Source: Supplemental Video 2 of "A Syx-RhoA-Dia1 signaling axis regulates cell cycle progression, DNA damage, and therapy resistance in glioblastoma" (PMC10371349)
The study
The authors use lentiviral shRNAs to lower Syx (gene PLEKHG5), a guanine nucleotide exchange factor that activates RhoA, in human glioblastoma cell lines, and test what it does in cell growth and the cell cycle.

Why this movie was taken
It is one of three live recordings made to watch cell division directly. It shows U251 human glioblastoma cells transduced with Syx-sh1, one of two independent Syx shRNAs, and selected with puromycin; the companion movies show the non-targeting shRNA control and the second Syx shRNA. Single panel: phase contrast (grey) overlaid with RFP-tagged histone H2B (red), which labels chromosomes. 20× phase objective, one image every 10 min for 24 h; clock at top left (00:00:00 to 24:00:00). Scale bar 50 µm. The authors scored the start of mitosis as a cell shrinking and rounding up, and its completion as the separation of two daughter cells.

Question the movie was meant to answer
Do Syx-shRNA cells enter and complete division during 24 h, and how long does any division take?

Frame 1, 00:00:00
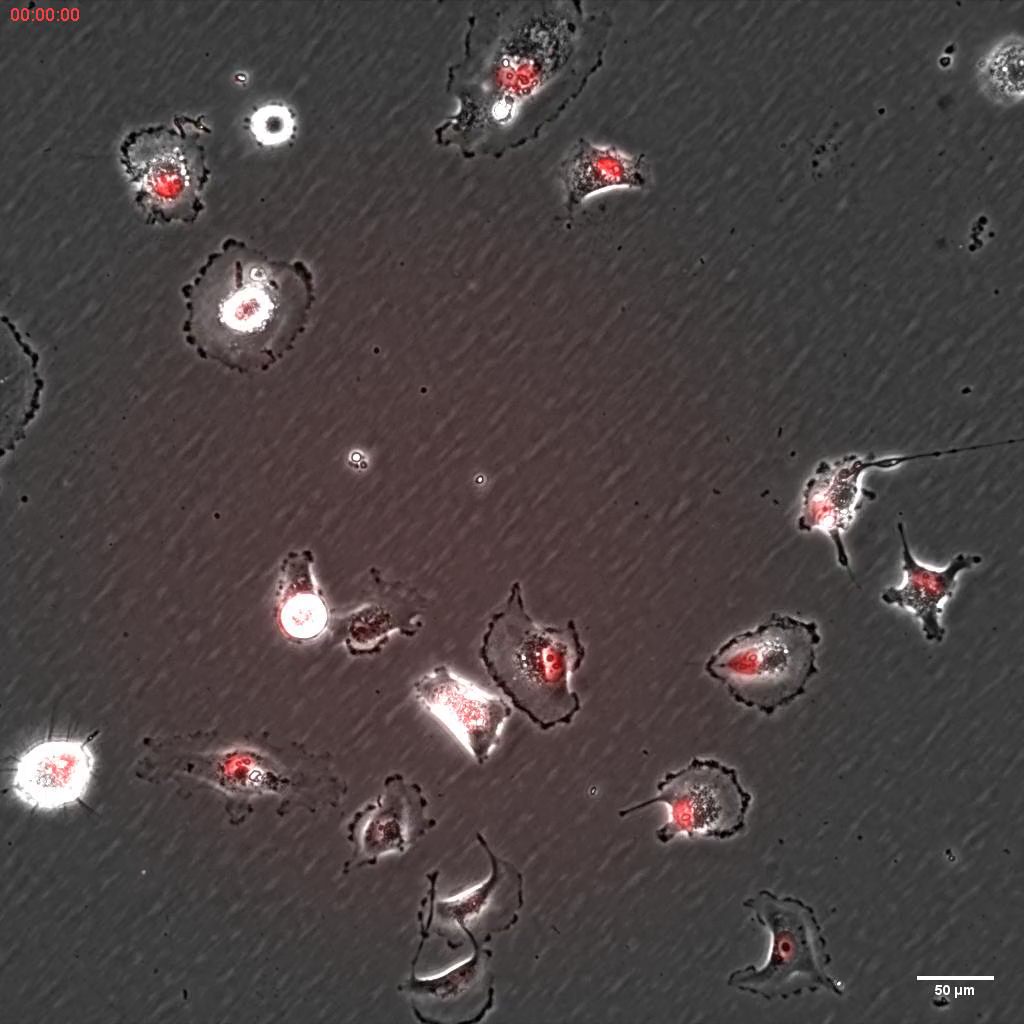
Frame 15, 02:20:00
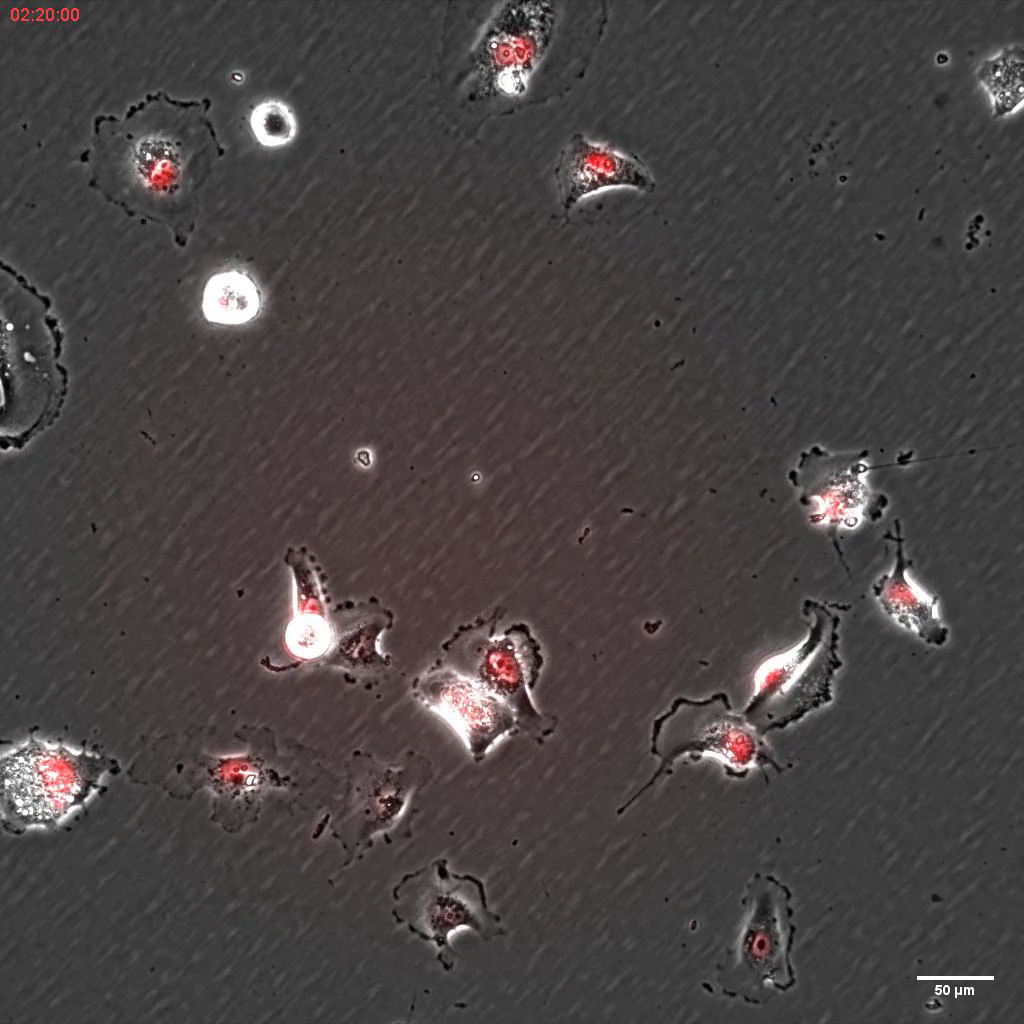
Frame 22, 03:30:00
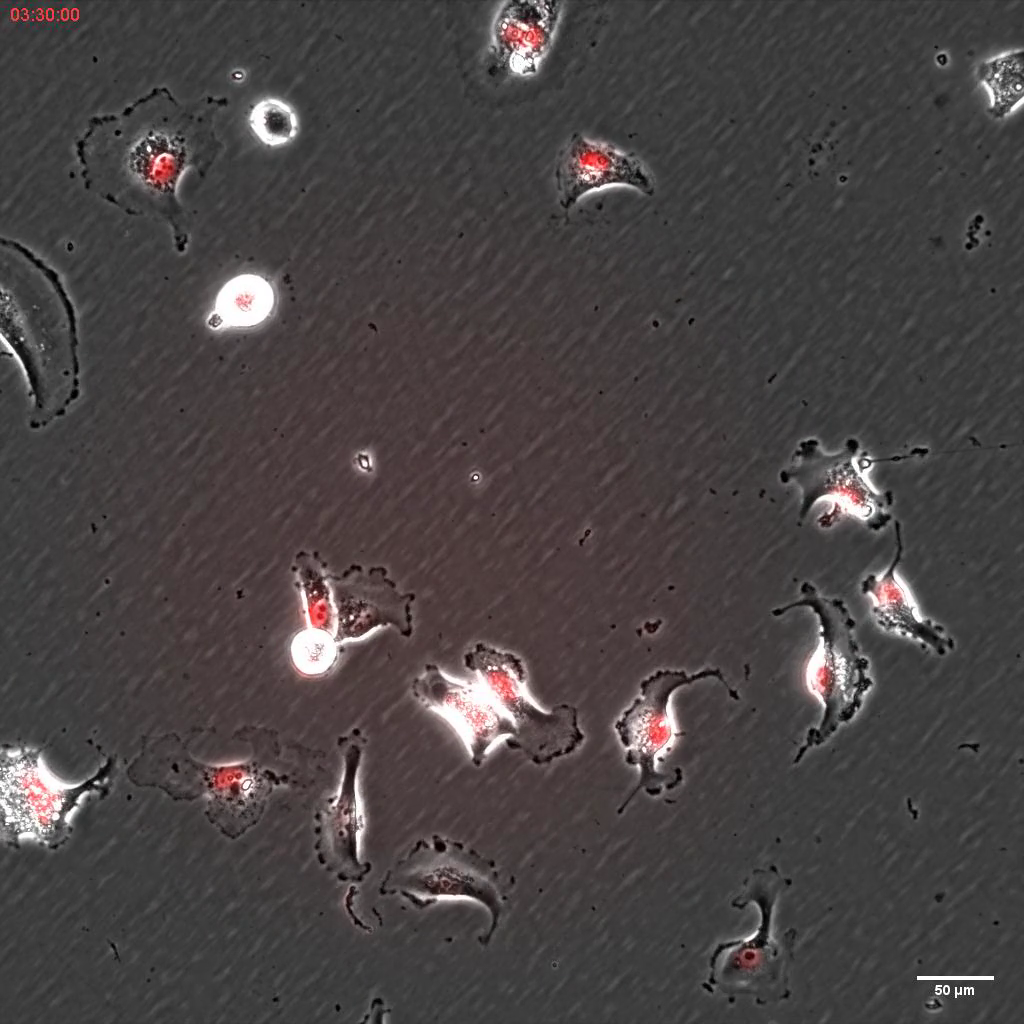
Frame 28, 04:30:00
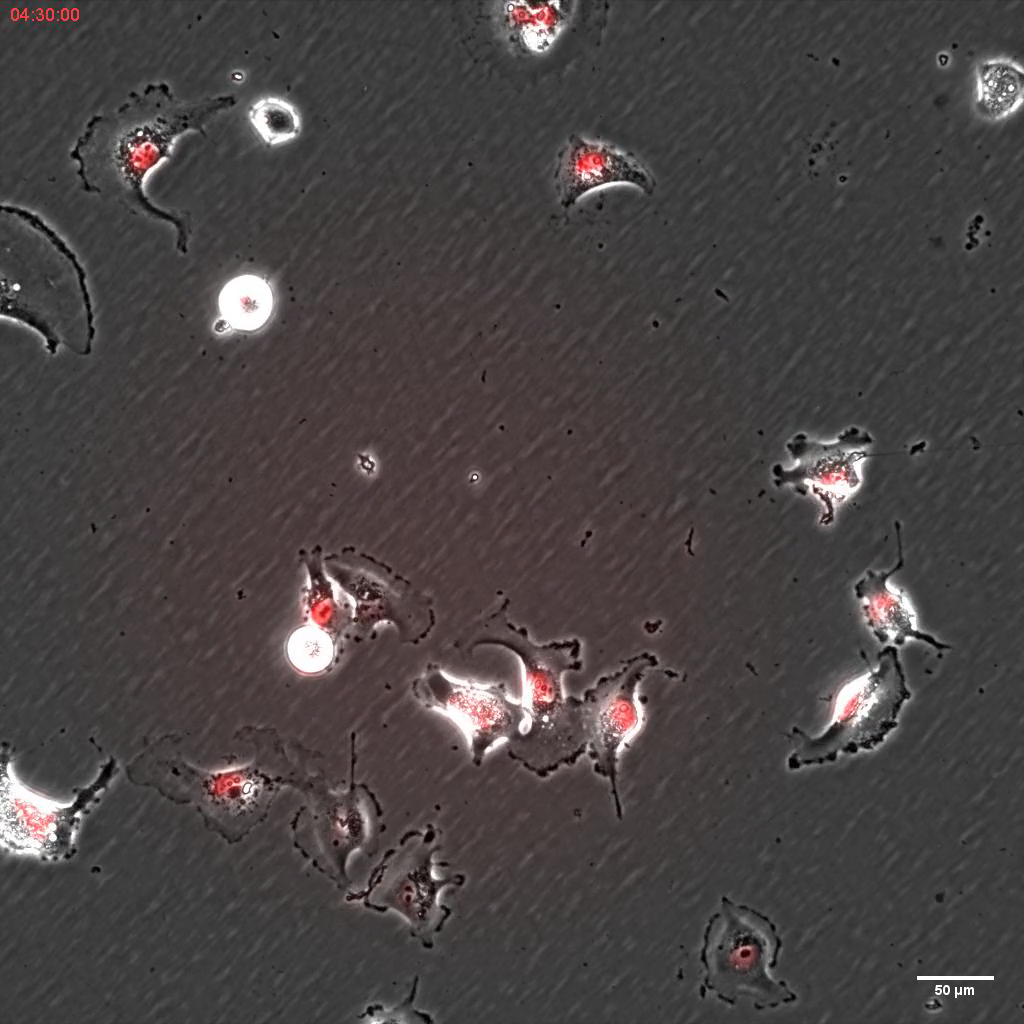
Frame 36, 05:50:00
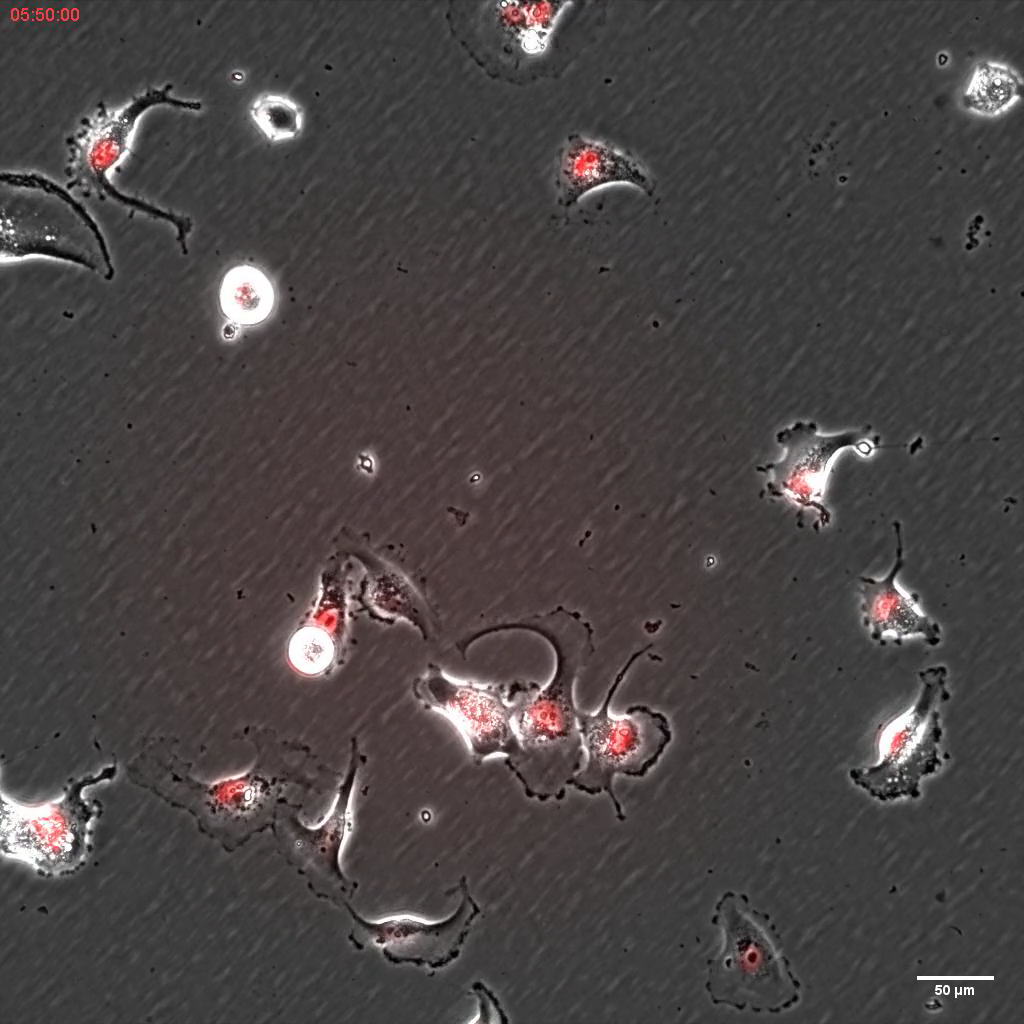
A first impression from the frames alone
Both binucleate cells carry a persistent compact phase-bright body beside their nuclei. Frames: the top-edge cell has two H2B nuclei and a bright round-to-oval body next to them from the first frame to the last. The disc cell re-spreads after its six-hour rounding with a similar body, which stays on it to 24:00 and is flanked by two nuclei. Most other spread cells show no such body. The notes treat the disc's sphere as a cytoplasmic bulge and do not link the two cells. Established: failed cytokinesis gives binucleate cells, and in other cancer cells an internalised (entotic) cell can physically block cytokinesis. Inference: the body could be an anucleate lobe pinched off during a misplaced furrow, or an engulfed or overlying cell or corpse that caused the failure. Either would offer a route to binucleation other than, or added to, weak furrow RhoA. Against engulfment, the disc's body appears to form from the bulging end of the rounded cell. Two cells are too few to exclude coincidence.

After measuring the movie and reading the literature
Bright bodies on binucleate cells are not specific
Two binucleate tumour cells really do carry bright blobs near their nuclei, but the two blobs look different and at least one forms from the cell's own bulge, while single-nucleus cells, including one control cell that divides normally, also carry small blobs.

Two cells in the Syx-sh1 movie hold two nuclei and a bright body, and the question is whether the body explains the missing division. What the bodies are made of, and whether they sit inside or on the cell, cannot be tested here: phase saturation hides any red signal in them.

The bodies are real in 2 of 2 cells. The large cell at the top edge already has two H2B nuclei and a ring-edged body at the first frame and keeps it to 24:00. The disc cell stays rounded for about six hours, bulges to one side as its chromatin becomes two masses (frames 37-40), then flattens; what does not flatten is a sphere that settles at 208-302 um2 from frame 49 to the end, flanked later by two nuclei.

They do not look like one phenomenon. The top cell's body is small and refractile like loose particles in the field; it slides over and away from a nucleus while granules collect beside it. Debris on or in a spread cell would behave so. That cell was binucleate before filming, so it says nothing about cause. The disc's sphere is several times larger and appears to come from the cell's own bulging end, as the first reader suspected. Attached debris was also present; the later particle stays separate, the earlier one is lost from view.

The link with binucleation is weak. One knockdown cell with one evident nucleus carries a bright particle in every sampled frame. One mononucleate control cell bearing two rings divides into separate daughters, and one daughter carries a similar ring at the end. So such small bodies are neither limited to binucleate or knockdown cells nor enough to stop division. Against this reading, bodies are commoner on the two binucleate cells than on the rest of this field (2 of 2 versus 1-2 of about 17, by eye and post hoc), and control binucleate cells were not counted.

For the disc, the likeliest account is failed cytokinesis with a lopsided cortex leaving an unspread remnant. Loss of DIAPH1 raises anaphase blebbing and multinucleation in HeLa, and Dia1 acts below Syx in this paper; applying that to one cell is inference. A pinched-off lobe, an engulfed corpse, or a third unspread daughter is not excluded. Small fibres are known to pass to a daughter while long ones jam the furrow.

The passages searched do not discuss these bodies or binucleate cells; Figure 2E shows knockdown cells with two nuclei and a bright slit as examples of mitosis. This is a descriptive detail in one or two cells, not a demonstrated route to binucleation.

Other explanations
(a) Engulfed or entotic cell or corpse physically blocked the furrow: about 10%. For: the disc cell had particles attached before and during rounding, one of them lost from view after about frame 12; trapped long fibres block cytokinesis and entosis promotes aneuploidy in hosts. Against: no separate object of the sphere's size is seen before the bulge; the lower-left particle lies outside the cell, not between the two H2B masses at frame 40; 1 control cell bearing small bodies divides, which shows they need not block, not that a larger one cannot.

(b) Fully pinched-off anucleate lobe (cytoplast): about 20% for the disc, a stricter form of explanation 2. For: bulge then compact sphere. Against: no scission is visible and H2B content cannot be read.

(c) Third, unspread DNA-containing daughter lying on the sister: about 8% for the disc. For: Figure 2E has a bright unspread half on a spreading Syx-sh1 cell at 160 min, resolved into two red nuclei by 240 min. Against: the sphere never spreads in 16 h and two nuclei already lie outside it.

(d) Display artefact as the source: rejected; the bodies persist and move with the cells. Saturation does inflate size and hide red.

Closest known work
Nearest, opened: PMC8065111. DIAPH1 depletion in HeLa increases anaphase blebbing and multinucleated cells; unequal pressure destabilises the furrow. Same: failed division with a cortical bulge, and a formin downstream of Syx. Differs: formin depleted, not its activator. Left as new: one Syx-sh1 cell keeping a compact bright remnant for about 16 h, not described in the passages I read.
Opened: PMC4910772: long nanotubes stay in the contractile ring and give binucleate cells, short ones pass to a daughter. Similar to the one dividing control cell; differs in material.
Opened: PMC10544585: review saying entosis promotes aneuploidy in host cells, citing Krajcovic 2011 (not opened).
Not opened, abstracts only: PMC5505699 (mitotic entosis); PMC5192218 (p120-catenin, MKLP1 and RhoA in multinucleation); PMC11269155 (routes to giant cancer cells).

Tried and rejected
Chromatin inside the body: R-G maps with saturated pixels masked; uninformative, because phase saturation hides red. Specificity: looked by eye for bodies on mononucleate and control cells; found on both, but the rough count in this field still favours the binucleate cells (2 of 2 versus 1-2 of about 17), and no blind count in controls was made. Debris becoming the sphere: the late particle stays separate, the early one is unresolved. The H2B peak listing in a check was flooded by flat background and not used. No tool calls were left for more tests at the final check.

